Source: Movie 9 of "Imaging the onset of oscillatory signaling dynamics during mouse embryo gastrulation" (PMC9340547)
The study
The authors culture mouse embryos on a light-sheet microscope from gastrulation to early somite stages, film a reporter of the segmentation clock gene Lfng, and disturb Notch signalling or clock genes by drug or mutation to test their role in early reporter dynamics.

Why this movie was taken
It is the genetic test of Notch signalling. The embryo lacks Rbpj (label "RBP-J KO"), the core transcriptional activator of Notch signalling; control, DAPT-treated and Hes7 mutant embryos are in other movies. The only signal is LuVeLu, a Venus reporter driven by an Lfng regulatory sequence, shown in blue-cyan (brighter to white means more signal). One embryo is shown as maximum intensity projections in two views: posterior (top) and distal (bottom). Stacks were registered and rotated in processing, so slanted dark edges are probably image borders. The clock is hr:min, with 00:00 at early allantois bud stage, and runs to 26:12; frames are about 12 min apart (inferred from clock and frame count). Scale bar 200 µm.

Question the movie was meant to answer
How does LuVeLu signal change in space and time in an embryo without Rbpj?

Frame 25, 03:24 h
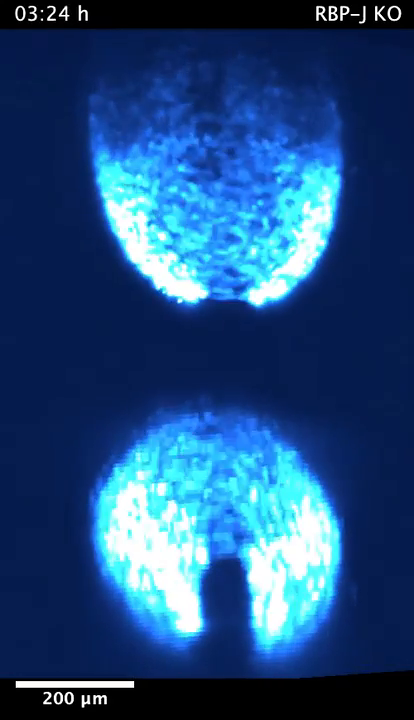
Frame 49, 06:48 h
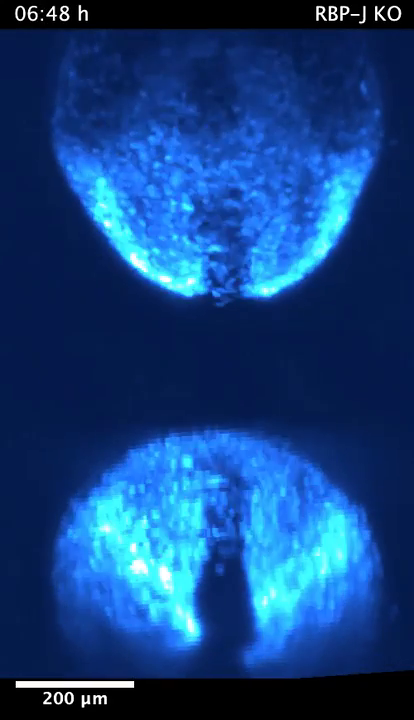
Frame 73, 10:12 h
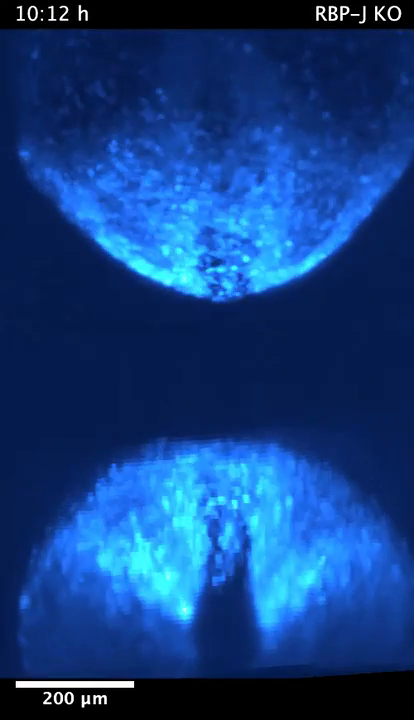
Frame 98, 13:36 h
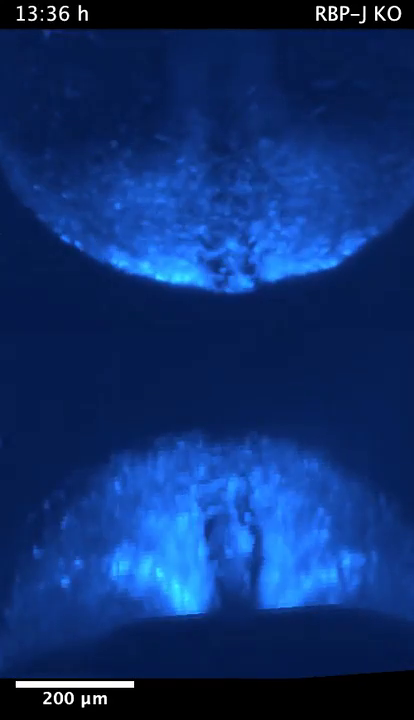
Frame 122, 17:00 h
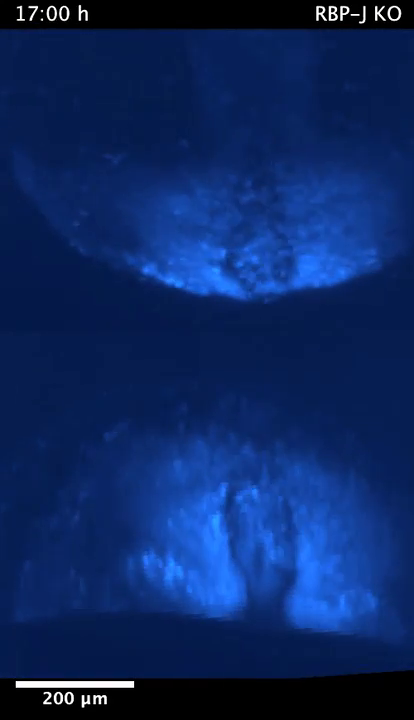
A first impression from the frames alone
Weak left-right synchronous ~2 h rhythm without Rbpj. Earlier notes followed small in-step rises (about a tenth of local signal or less) near 06:00, 08:24 and 10:12, then shoulders near 12:24, 14:24 and 16-17 h, on a falling baseline. Canonical Notch transcription is the standard driver of Lfng, so a near-normal period in its absence means another pacemaker input, such as Hes7 feedback with Wnt or FGF, or RBPJ-independent Notch activity. That both sides stay in step is striking, because Notch is thought to couple neighbouring cells. They may share an initial phase set by the large first pulse rather than any ongoing coupling. Bleaching explains a decline but not repeated rises on both sides.

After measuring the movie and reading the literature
Early segmentation clock ticks without Rbpj
In the one filmed mouse embryo lacking the main Notch transcription factor, tissue beside the primitive streak brightens and dims about every two hours for some five rounds, in step on left and right, as the authors themselves reported and plotted.

Before somites form, mouse mesoderm lights up in one large pulse of Lfng reporter and then begins to tick. The first reader noticed faint ticks, in step on both sides, in an embryo without Rbpj, and asked what drives them.

First, what goes against it. In this single embryo the rhythm does not beat a random-walk null. After 11 h it shares variation with background and upper tissue (0.5-0.6). And left-right correlation alone proves little, because the Hes7 mutant gives 0.62 in the same regions.

Even so, the early ticks are there. After removing duplicate frames (188 frames, 132 images), five of five peaks, near 4, 6, 8.4, 10.4 and 12.4 h, appear in left flank, right flank and midline. Two of the five are net rises on both flanks; the rest are bumps on a decline. The period is 2.16 h against about 2.2 h in the control movie. In the 1.5-3.2 h band the flanks correlate at 0.96 before 11.5 h, with no link to background. Size, not synchrony, separates genotypes: midline amplitude is 0.099 here, 0.099 in control and 0.014 in the Hes7 mutant, where a planted 4% rhythm would have been found. The shoulders at 14-17 h are tentative.

The reading is largely the authors' own. Their abstract states that initial synchrony and the first 6-8 cycles occur with Notch impaired; they count oscillations in 4/5 Rbpj and 0/6 Hes7 mutants. Fig. 3 plots both sides, and Fig. S6 adds three Rbpj embryos. The discussion raises Notch-independent input and suggests the pulse as synchroniser. Figure peaks lead the movie's by about 0.8 h, probably a clock offset.

What is seen is a rhythm without Rbpj. What drives it here is untested: no double mutant, no inhibitor on the mutant. Residual Notch acting without RBPJ remains a live rival, since Rbpj mutants studied later retain weak NICD and varying Hes7 (PMC2739441). Persistence in 7/7 DAPT embryos argues against it. Whether a shared start or continuing coupling keeps the sides together is open.

One possible addition, a rhythm that fades faster sideways when Notch is disturbed, was checked in Movie 3: three usable reporter embryos gave ratios of 0.57-1.23, overlapping the mutant's right side (0.63) but not its left (0.31). It stays a weak lead. The finding is real, sensibly read, and already published in this paper.

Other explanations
1. RBPJ-independent Notch activity (named by the first reader as an alternative). For: weak NICD and wild-type-like Hes7 patterns in Rbpj-/- PSM at E8.5-9.5; those authors call the line unsuitable for a total-loss test. Against: early cycles persist in 7/7 embryos given 50 uM DAPT from 12 h before imaging, though I saw no check of residual NICD in those embryos. About 20%.
2. Maternal or early RBPJ product fading. For: damping. Untested. Under 5%.
3. Illumination, display, registration or bleaching. For: late-window correlation with upper tissue and background (0.5-0.6). Against: none early, rhythm tiny in Hes7, independent trace in Fig. 3C. About 4% early, perhaps 15% for the 14-17 h shoulders.
4. Random wander on a falling curve. For: null not rejected. Against: 5/5 early peaks shared by three ROIs, control-like period, 4/5 mutants in the paper. About 3%.
5. Non-Notch coupling between sides or cells instead of a common start: not excluded, about 40%.

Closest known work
PMC9340547 (opened; the source): same genotype, reporter and conclusion. Left as new: only the numbers for left-right correlation and period in this mutant, which I did not find in the passages read.
PMC2739441 (opened): nearest other paper. Rbpj-/- at E8.5-9.0 lacks Lfng (n = 6) but keeps varying Hes7 (n = 5) and weak NICD; Psen1/2 double mutants and drug-treated embryos lose cycling. Same: a Hes7 rhythm probably surviving RBPJ loss. Differs: fixed tissue, later stages, and it concludes Notch is essential; the source film concerns earlier stages.
PMC4654481 (abstract only): zebrafish cells lose synchrony over 5-8 cycles when Notch coupling fails.
Riedel-Kruse 2007, zebrafish: not opened, known only from the source paper's account.

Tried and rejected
Left-right correlation as proof on its own: rejected, Hes7 mutant scores 0.75 unfiltered and 0.62 band-passed. Random-walk surrogate test: not passed by the Rbpj embryo. Clean separation from background: holds at 4-11.5 h, fails at 11-17 h (0.5-0.6). Loss of travelling waves: rejected, lag grows outward as in control early (0.2-0.4 h at 85-119 um, 0.6-0.8 h at 136-169 um). Lateral narrowing: weakened by overlap in Movie 3. My earlier Hes7 left-right value of 0.20 came from a narrow strip; the wider ROI gives 0.62. Outermost DAPT and Hes7 strips discarded because the embryo edge crosses them.

